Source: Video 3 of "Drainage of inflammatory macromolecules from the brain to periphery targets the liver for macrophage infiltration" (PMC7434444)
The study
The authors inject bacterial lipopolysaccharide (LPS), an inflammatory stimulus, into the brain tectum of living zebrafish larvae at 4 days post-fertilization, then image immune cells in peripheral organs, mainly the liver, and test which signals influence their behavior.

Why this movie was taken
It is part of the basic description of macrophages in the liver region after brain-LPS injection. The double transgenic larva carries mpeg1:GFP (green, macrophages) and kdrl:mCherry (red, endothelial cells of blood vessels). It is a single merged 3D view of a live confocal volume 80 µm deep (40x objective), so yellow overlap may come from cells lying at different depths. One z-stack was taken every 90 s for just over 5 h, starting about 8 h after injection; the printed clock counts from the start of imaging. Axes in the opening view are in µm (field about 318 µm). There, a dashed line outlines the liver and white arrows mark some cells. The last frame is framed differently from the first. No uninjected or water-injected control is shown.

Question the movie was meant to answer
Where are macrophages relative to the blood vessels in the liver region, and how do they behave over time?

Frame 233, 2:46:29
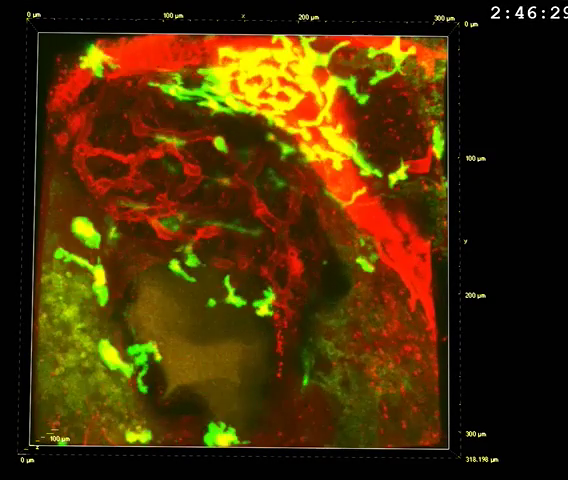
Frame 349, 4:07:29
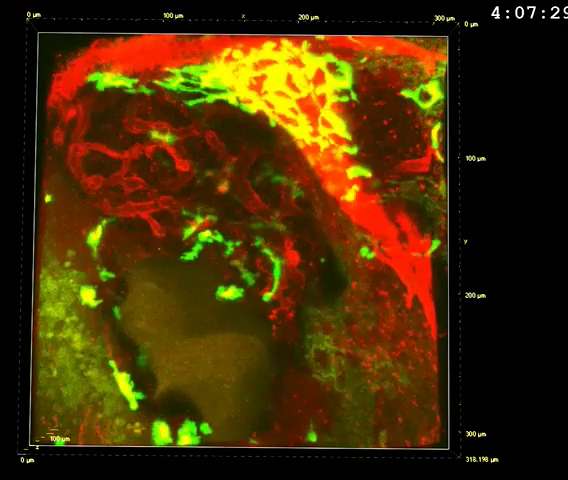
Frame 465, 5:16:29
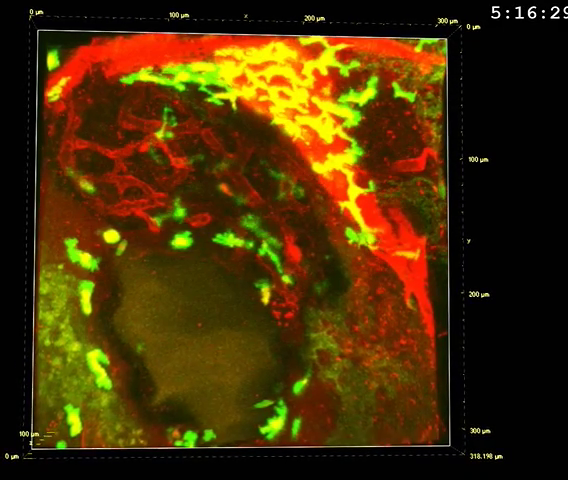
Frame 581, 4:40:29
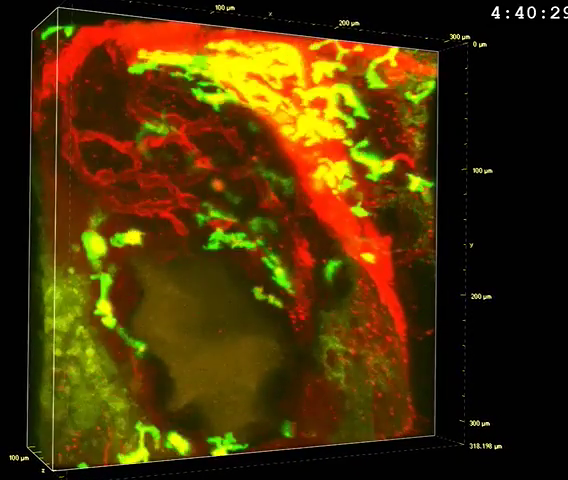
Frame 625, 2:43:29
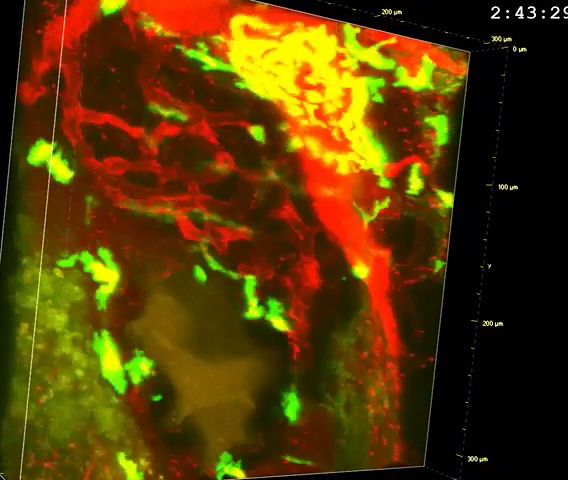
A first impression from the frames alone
Late macrophages outline the neighbouring organ, so the lower-lobe rise may be gathering at an organ interface. Frames: early macrophages are scattered at one flank of this organ. From about 3:09 more lie along its liver-facing edge, and by 5:16 separate cells form a broken ring around much of its outline, well beyond the liver. The upper lobe shows no similar rise. Over the same hours the organ's outline becomes larger and rounder, and the liver shifts about 20 µm toward the large vein, while the vein and its short side branch hardly move. Inference: macrophages may follow the serosal or peritoneal surface between organs, perhaps responding to local stretch or gut/yolk signals, rather than entering liver sinusoids. Alternatively, tissue movement brings an already populated surface into the imaged volume.

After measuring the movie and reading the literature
Immune cells build up beside the liver's edge
In one fish larva given a bacterial irritant in the brain, macrophages build up over five hours where the lower liver borders what is probably the gut, but the film cannot settle whether they lie between the organs or in the liver, and a true ring is not supported.

Three things limit this result. There is no control larva, no marker for the liver surface or gut, and no completed count in a second animal (a check failed). I also read cell movement by eye rather than tracking it.

The first reader saw something real but overdrew it. Along the liver-facing edge, macrophage area rises 6.6-fold between the first and last full blocks. My hand-drawn outline grew 1.42-fold, which cannot account for most of that. The rise begins near 2:10, not 3:09. It is confined mainly to one of four rim sectors. The yolk-facing flank falls, the right flank empties and partly refills, and the bottom is cut by the field. Rim occupancy goes from 0.46 to 0.61, reaching 0.71 only in the last frame, and macrophages are no more concentrated around the organ late (1.67) than early (1.70). The striking ring is one time point held on screen while the volume turns. I do not accept an organised ring.

The organ is probably the gut bulb: in the whole-body Video 5 a uniform fluorescent space with a scalloped edge sits beside the liver and above the yolk. This is inferred from another animal.

Tissue motion is part of the picture. Liver and lumen move together about 20-25 µm in five hours. In the stills, however, one cluster enlarges and divides into several bodies within about half an hour, and cells change shape and shift against vessels. Slow drift would not do this, though arrival from another depth remains possible.

Whether these cells are in the liver or beside it is unresolved. The rotation gives a crude depth for each point. Of seven points on liver-facing macrophages, three fit within the depth range of four points on the lumen outline (8-26 µm), two are 5-7 µm deeper, and two are 12-15 µm deeper. Lower liver vessels fit at 5-11 µm and upper ones at 31-35 µm, so the liver spans the same depths and the test cannot choose. Its calibration is also weak: a large vein and a macrophage lying on it disagree by 35 µm.

The authors show this late cluster inside their liver outline and call it vessel-independent (Figure 1-figure supplement 4c,f). My measurements do not contradict that. The interface reading remains a caveat that their raw sections could settle. Video 5 shows macrophages dotting the gut-bulb region by eye, while Video 8 already has one cell below the liver at 3 h.

Surface gathering of macrophages is known in injured mouse organs, and LPS-driven intestinal inflammation in larval fish. What remains is a timed build-up at one border in one larva. I give a mixed border gathering 45%, and mainly liver infiltration 35%. Cause, LPS dependence and stretch or gut signals are untested.

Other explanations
1. Mainly infiltration of the lower liver, vessel-independent, as the authors label it: 35%. For: Figure 1-figure supplement 4c,f places the late cluster inside their liver outline; 2 of 7 points lie clearly deeper than the lumen outline and liver vessels bracket the rest. Against: 3 of 7 points match the lumen outline depth, which is not exclusive.
2. Tissue motion or changing depth brings an already populated surface into view, as the main cause: 15%. For: liver and organ shift together about 20-25 µm; Video 8 has a cell there at 3 h. Against: quick appearance and shape change (by eye, one cluster).
3. Other, including a detection or projection effect on the rise: 5%.
Separately, the complete ring is more likely chance alignment and projection than an organised structure: enrichment flat and occupancy 0.53-0.61 from frame 205 until the last frame. Stretch or gut/yolk attraction: untested, no support beyond coincidence in time.

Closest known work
Nearest opened: PMC7434444 (source; passages and two figures): the same cells, labelled vessel-independent liver infiltrates. Left as new: only the timed build-up at the liver's lower border and the doubt about which side of it cells lie on.
PMC6328554 (passages opened): larval zebrafish macrophages mainly outside the liver before damage, entering after hepatocyte damage; different stimulus, no gut border.
PMC8129080 (passages opened): mouse cavity macrophages gather on injured liver/lung surfaces without deep invasion; different species and injury, and few such cells on lungs after LPS.
PMC13754749 (passages opened): peritoneal LPS in zebrafish larvae gives intestinal neutrophil infiltration at 24 h; different cell and route.
PMC8674319 (abstract only): mouse peritoneal macrophages gather at injured intestine.

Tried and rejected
Watershed lumen segmentation was unstable; hand-drawn outlines were used, so organ growth is not claimed from them. First parallax run used display rather than pixel coordinates, replaced by a check. Drift registration, rim-cell counts, upper-lobe counts and Video 5 counts did not run (script error). Frames from 449 on were excluded from time courses (frozen clock, rotation, replay). The macrophage sheet over the vein was excluded. My first version of this report gave the lumen depth as 14-26 µm from three points; a fourth (8 µm) is now included, and the lower vessel depths that weaken the interface reading are now stated.

